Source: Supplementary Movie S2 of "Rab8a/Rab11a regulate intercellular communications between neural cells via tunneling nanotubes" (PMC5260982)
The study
The authors examine tunneling nanotubes (TNTs), thin F-actin-based membrane tubes that can connect cells, in cultured rat Schwann cells and in sciatic nerve. They ask what may move through them and test the role of the small GTPases Rab8a and Rab11a.

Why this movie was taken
It is part of the basic description of exchange between cultured Schwann cells. Primary Schwann cells from newborn transgenic rats expressing either EGFP (green) or RFP (red) were mixed 1:1, co-cultured for 24 h and observed by live time-lapse fluorescence microscopy at 37 °C. Each colour marks the cell population making that protein. Single panel, no cell labels; nothing in the frames says which thin processes are TNTs. A scale bar is drawn without a value (the related figure gives 20 µm; unsure it applies here). A small clock at bottom left is hard to read. Methods give one image every 3 min for up to 3 h for this type of experiment, but the frame count does not clearly fit this.

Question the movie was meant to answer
Does fluorescent material pass between neighbouring Schwann cells, and if so, by what route and in which direction?

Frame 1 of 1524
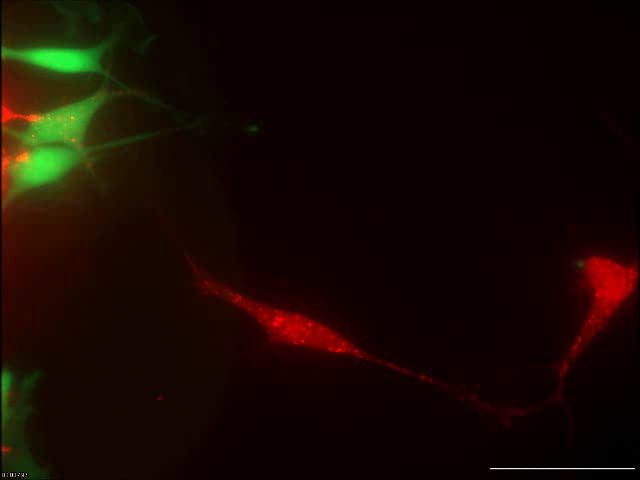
Schwann cells in culture, away from axons, take on a spindle shape and send out long processes that explore the dish and meet their neighbours. Here EGFP-making and RFP-making cells have shared a dish for 24 h. Since each cell should make only one protein, the other marker inside it would suggest transfer. Candidate routes are TNTs, released vesicles, or engulfment of a neighbour's fragments.

The system has probably already begun exchanging material. One EGFP cell in the cluster holds scattered RFP puncta, densest where an RFP neighbour's process meets it, while the EGFP cells above and below it have few or none in their bodies. The puncta suggest packaged cargo, perhaps endosomes or lysosomes, rather than free RFP diffusing through an open cytoplasmic bridge. RFP material lying over or under the cell could look similar in this widefield-like view.

The RFP cells are themselves granular, so such packets exist in possible donors. Two of them meet through long, branched processes, but exchange between same-marker cells would be invisible. A small EGFP speck beside one RFP cell hints at the reverse direction, though it may lie outside. EGFP dims in acidic compartments while many RFPs do not, so EGFP transfer could be under-detected. Thin EGFP processes extend from the cluster; whether any is a TNT is unknown.

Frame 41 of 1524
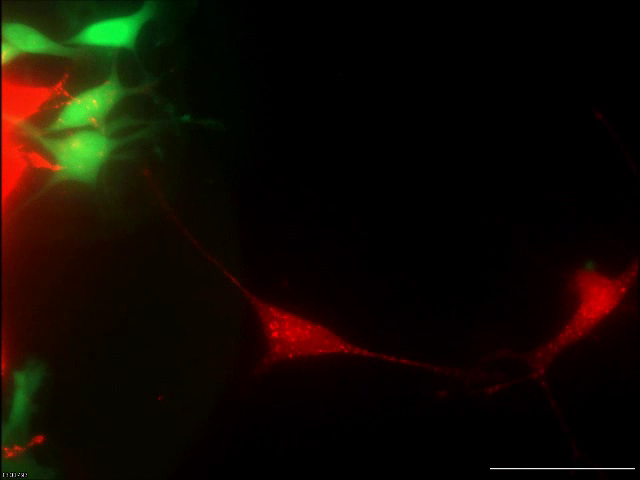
The Schwann cells keep crawling and renewing their contacts, so exchange could happen at junctions that form and dissolve. The EGFP cluster shifts while an RFP cell moves in behind it and spreads branched, granular processes along both nearest EGFP cells. These branches reshape repeatedly: one lies along the upper edge of the lower EGFP cell, pulls back, then others run along its lower edge.

The first EGFP cell's RFP puncta travel with it, even after the RFP branches shift along its border. This favours cargo inside or attached to the cell over an overlying neighbour. Several puncta then become visible in the lower EGFP cell, later fewer and fainter; uptake is possible, but focus or overlap could explain them, and no punctum is seen crossing.

The isolated RFP cell quickly extends a thin process almost to the cluster, then its tip stalls nearby, probably probing. Its shape fits a leading process, with no bridge yet shown.

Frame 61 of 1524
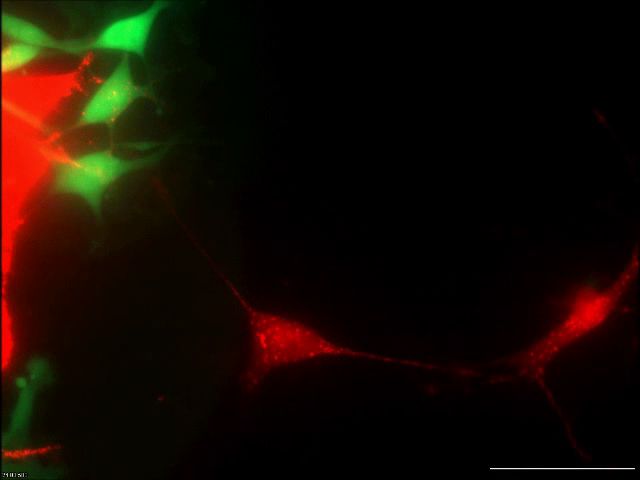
The two EGFP cells that had been pressed together pull apart, and a thin EGFP strand stays stretched between them as the gap opens. In other cell types, TNTs can form this way, when touching cells move apart and draw out a membrane tether. This strand could be one, or an ordinary retraction fibre; whether its interior is open to both cells cannot be seen. RFP puncta sit near its upper end, at the base of the donor-like EGFP cell, but none is clearly followed down it.

That upper cell keeps its RFP puncta as it narrows and moves off the RFP branches, which strengthens the case for cargo it carries. Below, an RFP process now reaches onto the lower EGFP cell's body, still continuous with its RFP owner. This mixed signal therefore probably reflects overlap or close contact, not delivered protein.

The isolated RFP cell's process remains stalled just short of the cluster.

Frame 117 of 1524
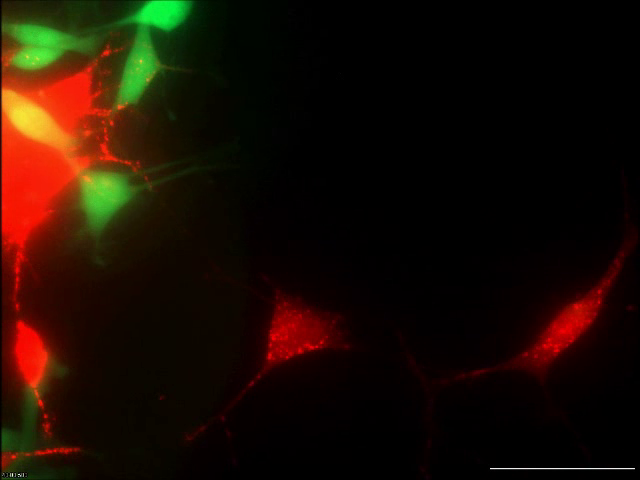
The Schwann cells are dismantling some contacts while building others, so any exchange route here may be short-lived. The EGFP strand between the separating cells briefly has an RFP spot at its lower end, then is lost as the gap widens. This could be cargo in the strand or an RFP branch touching it; no passage is followed. Beaded RFP branches then fill the gap, reaching the upper EGFP cell's tip and the lower cell's edge. The upper cell still carries its puncta, some now beside its side process.

An EGFP cell body slides over the RFP mass along the mixed-signal process noted earlier, so at least part of that process was probably its own leading process, not an RFP one. Its mixed signal is best read as overlap.

An RFP cell moves away from the mass, trailing a beaded strand. The isolated RFP cell loses its long process toward the cluster and its visible link to its RFP neighbour while extending a new branched process, probably repolarising.

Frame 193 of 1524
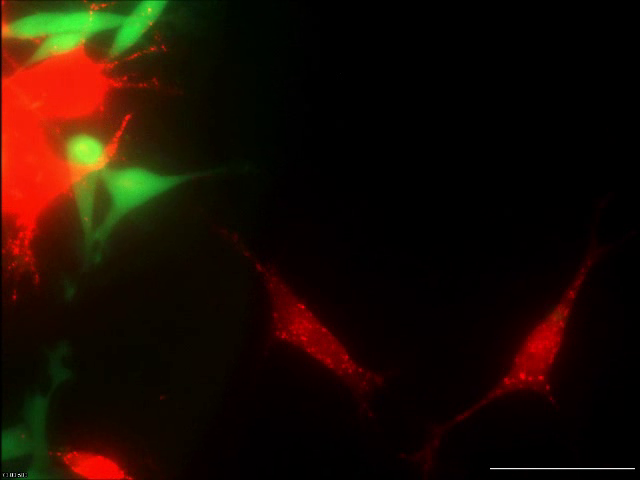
The Schwann cells keep making and breaking contacts, and here close contact leaves little detectable cargo behind. RFP branches lie across the lower EGFP cell and along its side process, then withdraw, leaving its body almost free of RFP. Its earlier puncta were therefore probably overlying branches, or cargo since moved or out of focus.

The EGFP cell on the RFP mass moves to its edge, loses much of its mixed signal and rounds up while keeping a long process beside its EGFP neighbour. This supports overlap; the rounding may reflect weakened adhesion or approaching mitosis. A small RFP punctum in that process is a candidate for transfer, with no source seen.

The beaded strand behind the departing RFP cell breaks early, and its remnant stays with the mass, closing that possible route. The isolated RFP cell withdraws its rear process, becomes spindle-shaped and briefly appears to touch its RFP neighbour before they separate. Its opposite process now points toward the EGFP cells, without visible contact.

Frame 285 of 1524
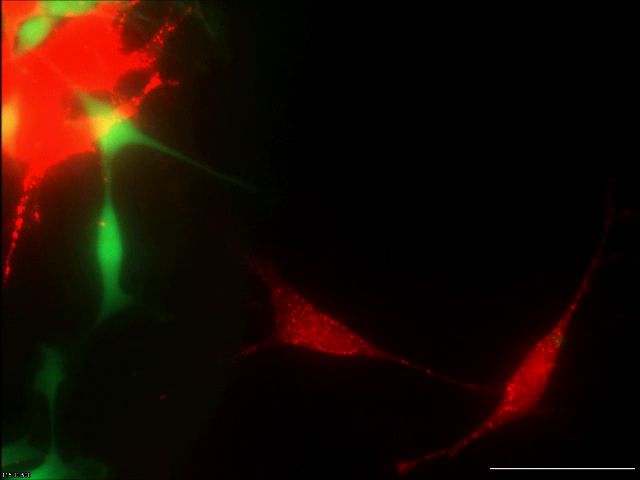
The rounded EGFP cell does not divide. It re-enters migration by pouring its body into its long process: the round part shrinks as the process swells, then the cell slides away from the RFP mass as a single spindle. Its rounding was therefore not mitosis. In migrating Schwann cells, actomyosin contraction can move the body this way.

The spindle carries an RFP punctum at its trailing end into open space, making internalised or attached cargo more likely than overlap. The EGFP neighbour moves onto the mass, and its mixed signal there is probably overlap. A thin strand with faint RFP spots stretches between the two. It could be a TNT drawn out by separation or a trailing process, and no spot is followed along it.

The isolated RFP cell withdraws its process toward the EGFP cells and extends another to its RFP neighbour, where contact seems to persist but exchange would be invisible. That neighbour's EGFP speck moves with its body, modestly strengthening the case for reverse transfer, although surface attachment remains possible.

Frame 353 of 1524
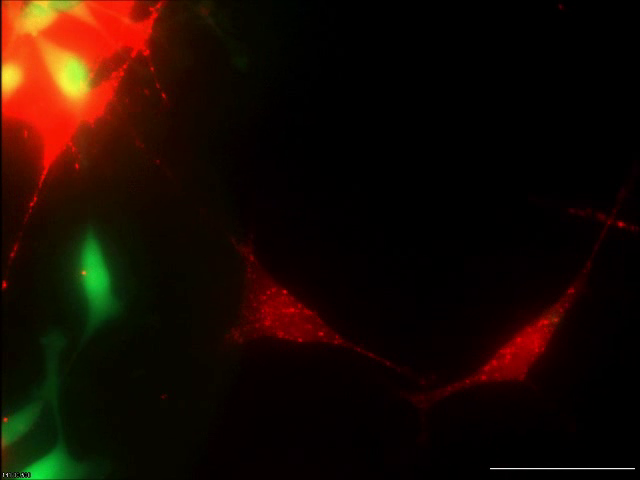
The separating EGFP cells finish breaking their link, and the spindle cell leaves with its RFP punctum. The strand is intact at first. The neighbour then abruptly withdraws its long side process and rounds onto the RFP mass. A thin tether with RFP beads still points at the spindle's tail before the visible link is lost, leaving beads beside the mass. They could be cargo in the tether or an RFP branch tracking it; none is seen reaching the spindle.

The punctum stays with the spindle, shifting from its tapering rear to beside the middle of its body as the tail retracts. That fits internalised cargo drawn inward, though a surface-attached particle could shift similarly. The neighbour's stronger mixed signal comes with its move over the mass, so overlap explains it best.

A faint RFP strand with a few beads now joins the mass to the isolated RFP cell's process. It has TNT-like geometry, but both ends are RFP cells, so exchange along it would not show. Another EGFP cell arrives near the lower cells with an RFP punctum, source unseen. The two RFP cells meet mainly at process tips. The EGFP speck in the farther one persists and moves with its body, only slightly dimmer, which strengthens the case for carried EGFP material.

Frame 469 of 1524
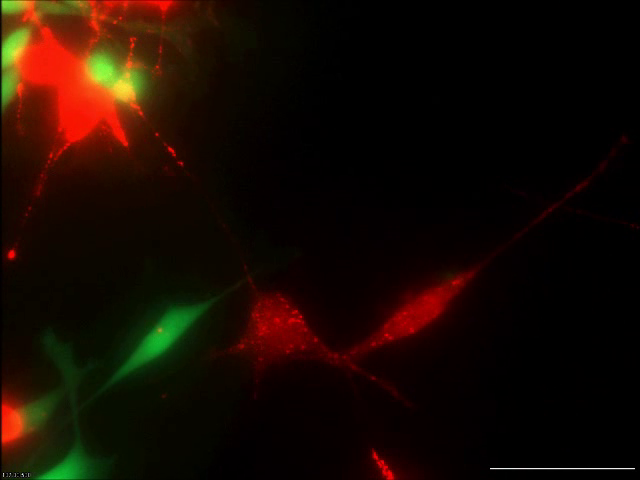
The EGFP cell on the RFP mass divides. It stays spherical for most of about 70 frames, then quickly becomes two adjoining round bodies, probably through cytokinesis, so its earlier process withdrawal and rounding were best explained by preparation for mitosis. If the clock counts minutes, it is spherical for roughly half an hour, a plausible mitotic duration. Division would split any acquired cargo between daughters without new transfer. One daughter's mixed signal coincides with a beaded RFP branch, so overlap is likely.

The EGFP spindle cell contracts, turns and extends a new leading process that reaches the edge of the nearer isolated RFP cell. Its RFP punctum, briefly hard to see, reappears near the middle of its body, which favours internalised cargo. The new contact is a possible exchange site, but no cargo is seen crossing.

The RFP strand from the mass to that same RFP cell fades from view early, and a partly beaded one spans the gap again by the end, crossing near the spindle's tip. A link that comes and goes could be a TNT or exploratory processes meeting, and RFP exchange along it would be undetectable. The two isolated RFP cells draw closer, and the farther one still carries its EGFP speck.

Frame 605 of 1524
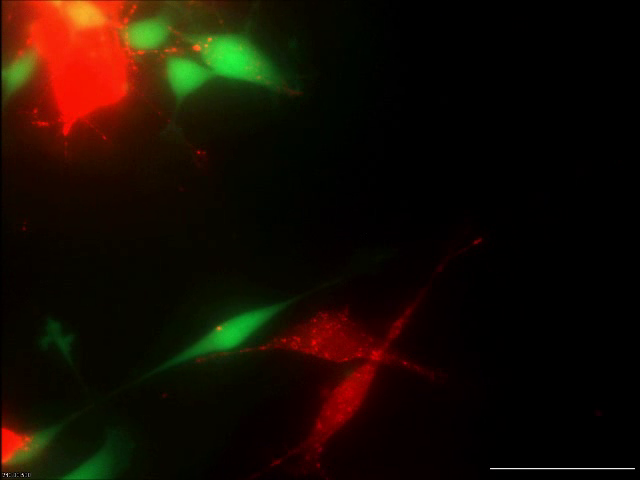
The two new EGFP daughters re-attach and spread, finishing the return from division. They stay round for most of the interval, then leave the RFP mass. One flattens into a triangle and sends out a thin process. The mixed signal disappears from the daughter body that had it, supporting overlap rather than acquired RFP.

A larger EGFP cell migrates out beside them with several RFP puncta, concentrated toward its rear where beaded RFP material trails. Those farther forward in its body could be internalised cargo; those at the rear could still be neighbouring branches.

The RFP strand spanning to the isolated cell loses its visible far end early. Its thick beaded part advances into open space, then retracts, so that part fits an exploratory process better than a stable TNT.

The EGFP spindle cell advances with its single punctum. A beaded process from the nearer RFP cell grows along its flank, yet no additional punctum is evident: contact alone has not produced detectable transfer. The farther RFP cell turns and slides past its RFP neighbour, keeping contact.

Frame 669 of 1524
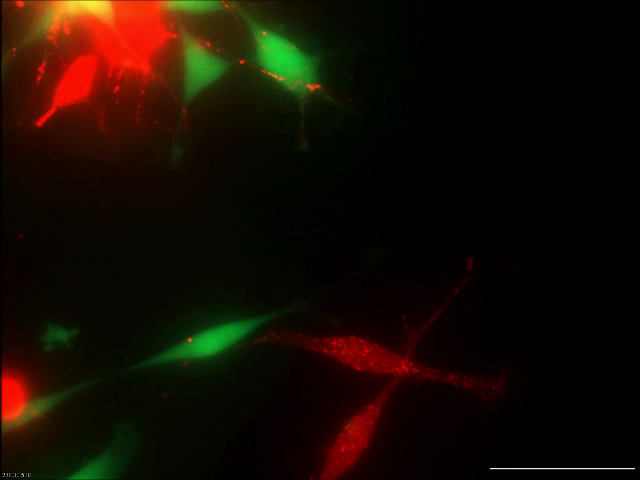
The Schwann cells use one another as tracks here, so carried cargo and mere contact have to be separated. A beaded RFP process grows from the mass across the larger EGFP cell and past its front, adding a bright row of spots along its lower flank. That row is probably contact. A patch of finer RFP puncta was already in this cell before the process arrived, however, and stays recognisable beside the row. Faint RFP also follows a side process the cell extends away from the beaded row. These features fit material inside or attached to the cell, though fine underlying branches could add to them. An upper punctum also remains separate.

The EGFP spindle cell backs away from its RFP neighbour, whose flanking process withdraws as that cell elongates the opposite way. The spindle's punctum keeps pace but sits at the cell margin, weakening the case for internalisation; surface attachment fits as well. A faint RFP speck under the spindle could be residue from the withdrawn process.

A flattened EGFP fragment loses its visible stalk yet keeps changing shape, probably a severed, still-motile lamella. If so, shed cytoplasm offers a TNT-independent source of cargo. Nearby, a bright RFP cell rounds up, and its glare could explain the mixed signal in the adjoining EGFP process.

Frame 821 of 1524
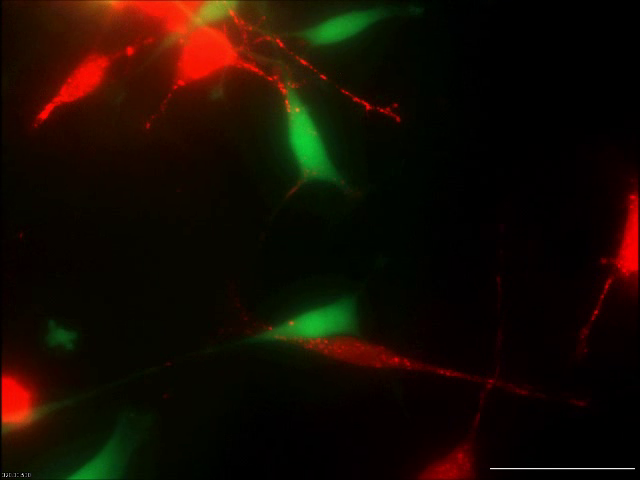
The larger EGFP cell leaves the beaded RFP process it was lying against, and the row of spots along its flank stays behind in the process, now alone in open space. That row was therefore contact, not acquired cargo. A finer scatter of RFP goes with the cell, and RFP follows both forks of its leading process as it advances, with no RFP cell ahead. The RFP stands out more in the thin forks than over much of the brighter EGFP body, so leakage of EGFP signal cannot explain it. Acquired material fits best, although fine RFP branches beneath remain possible. Another beaded branch then reaches its tail, where RFP spots cluster.

The triangular EGFP daughter retracts its thin process, meets the larger cell, then appears to cross the RFP process and depart as a spindle, without obvious puncta.

The EGFP spindle cell reverses, broadens its front and slides along its RFP neighbour, stretching a long rear strand. Its single punctum moves with it; despite renewed broad contact, none is clearly added to the body. The two RFP cells separate their bodies while their processes still cross, and the farther one carries its EGFP speck with its body until that part leaves view. The rounded RFP cell near the EGFP fragment has not divided.

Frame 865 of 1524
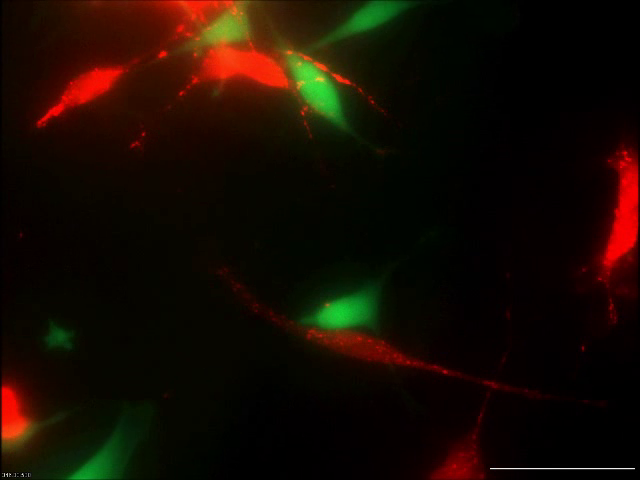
The larger EGFP cell reverses toward the RFP mass, and its apparent new gain of RFP again proves to be mostly contact. It first withdraws one RFP-bearing leading fork, while a beaded RFP branch grows from the mass along its body, making a row of spots that looks internal. When the cell then shifts back and sideways, the branch's distal part is left in open space beside it. A few spots still over its body and a faint one at its remaining process tip stay unresolved.

That branch is the leading process of a compact RFP cell at the mass. The cell elongates along it and its body comes to lie against the larger EGFP cell, so process extension is followed by movement of the body. The RFP cell that rounded near the EGFP fragment is a different one, and it still sits there undivided.

The EGFP spindle cell withdraws its long rear strand, quickly near the end, and compacts. Its single punctum stays at the body margin and is not visibly joined by others, despite prolonged contact with its RFP neighbour, which meanwhile extends a process past it. This argues against rapid, bulk transfer at this junction, though small or EGFP-to-RFP transfer could go undetected.

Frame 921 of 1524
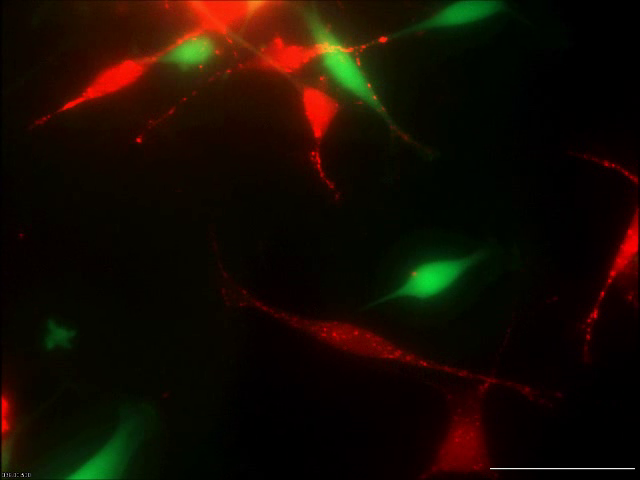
The EGFP spindle cell ends its long contact with its RFP neighbour, testing whether that contact left anything behind. It extends a process away, moves its body after it and peels off with a tapering tail. Its single RFP punctum travels along, still near the margin; no others become evident, and the RFP neighbour shows no clear EGFP gain. Prolonged contact alone therefore produced no detectable transfer.

The RFP cell elongating from the mass first lengthens its beaded process, then its body becomes two-lobed and the leading part moves out behind that process. Another RFP body remains at the mass, dimmer toward its rear. No rounding came first, so overlapping cells separating fits better than division, which cannot be excluded. A thin strand trails from the departing cell, with unknown continuity.

The EGFP cell on the mass moves off and loses its mixed signal, again favouring overlap. A beaded RFP branch swings across the larger EGFP cell to the tail of another EGFP cell, making a new possible exchange site. RFP spots along the larger cell's regrown process remain ambiguous.

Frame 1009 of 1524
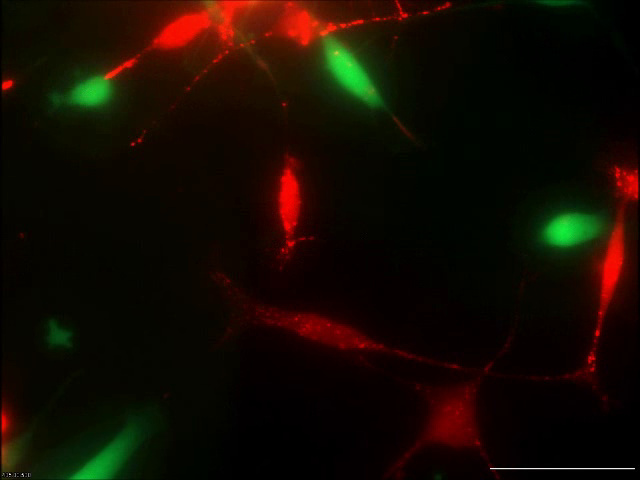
The larger EGFP Schwann cell gives further evidence of acquired cargo. The beaded RFP branch leaves its flank, yet a few puncta remain near both ends of its body as it shortens. RFP signal also follows its front process as the fork becomes a single process that changes direction. Internalised or firmly attached material fits better than an overlying branch, though no route of entry is seen.

An EGFP daughter gives the opposite result: an RFP process lies across its body, but the daughter moves beyond the process tip without evident RFP, so this contact was overlap.

The departing RFP cell becomes a spindle, repeatedly reshaping its leading tip while trailing a thin beaded strand. The strand's far end meets the tip of a thin EGFP process lying over the mass, making a contact between unlike cells where transfer would show. RFP runs along that process too, from the strand continuing over it or from cargo. No bead is followed across, so openness is unproven.

The EGFP spindle nears another RFP cell, abruptly withdraws its rear tail and compacts. Its punctum fades from view, perhaps hidden by the thicker body. The RFP cell that held the EGFP speck is back in view without it, so that material was lost, degraded, quenched or out of focus.

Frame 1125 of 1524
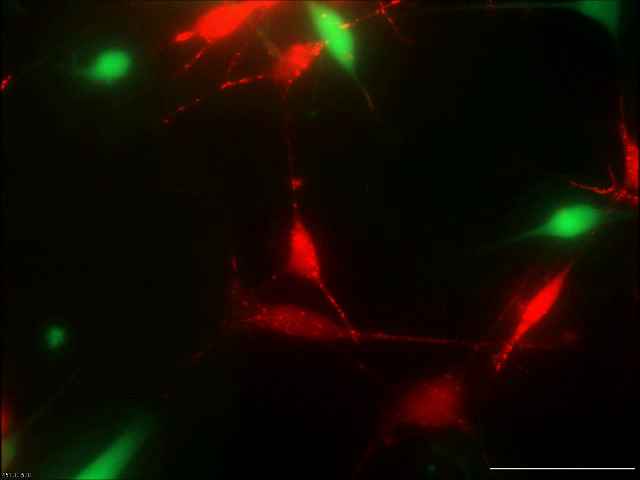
The departing RFP Schwann cell now looks like a bridge between two cell groups. Its leading process reaches the isolated RFP cell, then crosses that cell's long process and continues beyond. Behind it, the thin strand lengthens as the body advances. Its far end first lies at the EGFP process tip, then appears to reach an RFP body that moves over it, so the brief contact between unlike cells can no longer be separated. A bead on the strand stays near the cell's rear and is not seen entering the EGFP process. A tether stretched by separation is a good TNT candidate, but a retraction fibre would look the same.

The EGFP spindle re-extends a process away from its RFP neighbours as one of them slides past, trailing a fine beaded strand along its edge. A faint RFP spot on the spindle's upper margin may be its earlier punctum; spots beside the strand are probably contact.

The RFP process touching the EGFP daughter retracts, leaving no evident RFP behind. The larger EGFP cell keeps RFP in its shortened front process, supporting retained material, while fresh contact with RFP branches obscures its body. The detached EGFP fragment contracts to roughly half its earlier area, perhaps losing motility.

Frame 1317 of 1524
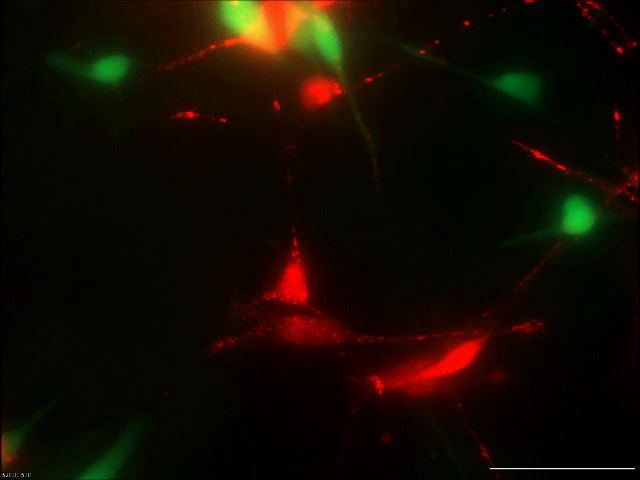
The RFP cell sliding away from the EGFP spindle draws out its rear into thin beaded strands, which stay stretched to the spindle's lower edge after the cell climbs onto an RFP neighbour. This is a plausible TNT geometry, but RFP spots beyond the spindle suggest the strand runs beneath it toward another RFP cell. The spindle rounds and shows small RFP spots at its margin; none is seen leaving the strand to enter it.

The cell I called a bridge withdraws its leading process and settles against its RFP neighbour. The bead behind it merges into its shortening tail. The strand thins and its link to the mass becomes unclear, while a separate bright bead appears beside the RFP body there.

A beaded RFP branch separates from its parent body and remains as a shrinking fragment. The old EGFP fragment fades almost completely while the EGFP cells lose much less, so it is probably disintegrating or detaching. Fragments could therefore supply cargo without TNTs, though no uptake is seen. The larger EGFP cell lengthens its RFP-bearing process, supporting retained material; new mixed signal at the mass fits overlap.

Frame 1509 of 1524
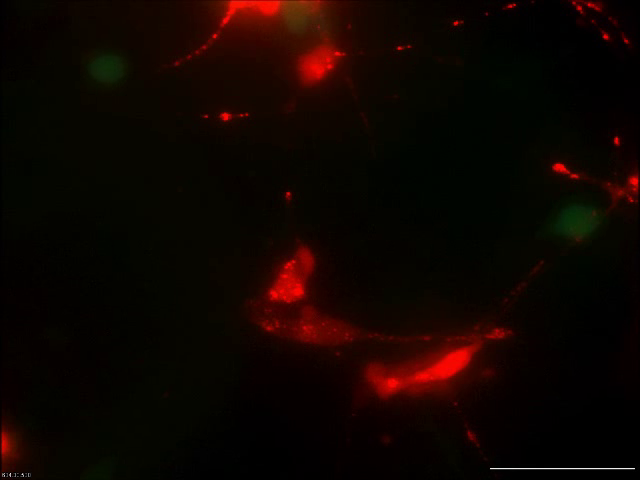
The Schwann cells stop exploring, and the culture is probably under stress. Processes still shorten early, but by about frame 1400 cells and fragments barely move. EGFP fades over the same period, losing most of its signal at the same pace in two well-separated cells. Such uniform loss cannot be transfer. Focus drift is unlikely to be the main cause, because RFP granules stay sharp and RFP in the isolated cell hardly falls; leakage would not match so well between cells. A shared cause such as acidification, which dims EGFP more than many RFPs, or EGFP bleaching fits better, and the arrest makes acidification with failing energy supply an attractive guess. Late on, the former bridge cell pushes out a smooth RFP lobe without puncta, and the RFP cell near the spindle swells at one end. These look like blebs, though death is not shown.

The bead beside the mass travels toward the former bridge cell, then stalls on its own. It seems to mark the strand's recoiling free end, which fits a retracting fibre rather than a lasting TNT.

Faint RFP remains along the larger EGFP cell's process as its EGFP disappears, arguing against EGFP bleed-through, though a fine RFP branch is still possible. No transfer through a tube is seen.

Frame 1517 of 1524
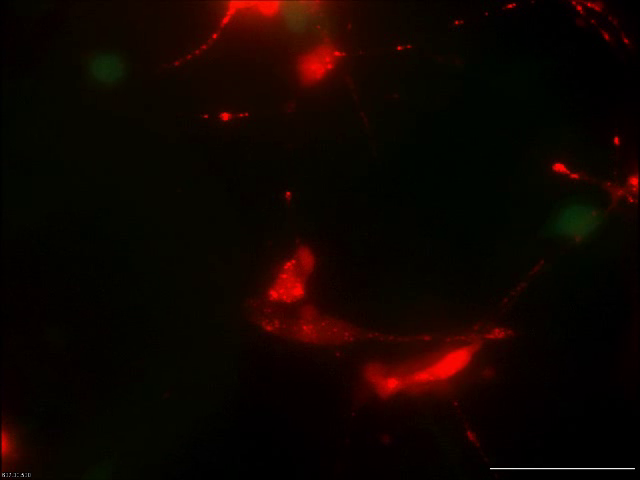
The Schwann cells have essentially stopped: no process extends or withdraws, and no contact is made or broken. The RFP granules in the cell bodies and the beads along processes also keep nearly the same arrangement, so organelle transport is probably slowed as well as crawling, although this interval is short. A loss of motor and actin activity, perhaps from light damage or falling ATP, would explain both.

The former bridge cell's smooth lobe neither grows nor retracts. A typical bleb is pulled back as an actin cortex reforms beneath it, so persistence would fit a weakened cortex if enough time has passed. The RFP cells still hold bright signal in their bodies, which argues against gross membrane rupture in them; the remaining EGFP bodies stay dim.

The retracting strand's bead stays isolated, and no cargo crosses between cells. Lack of transfer now says little about healthy cells.

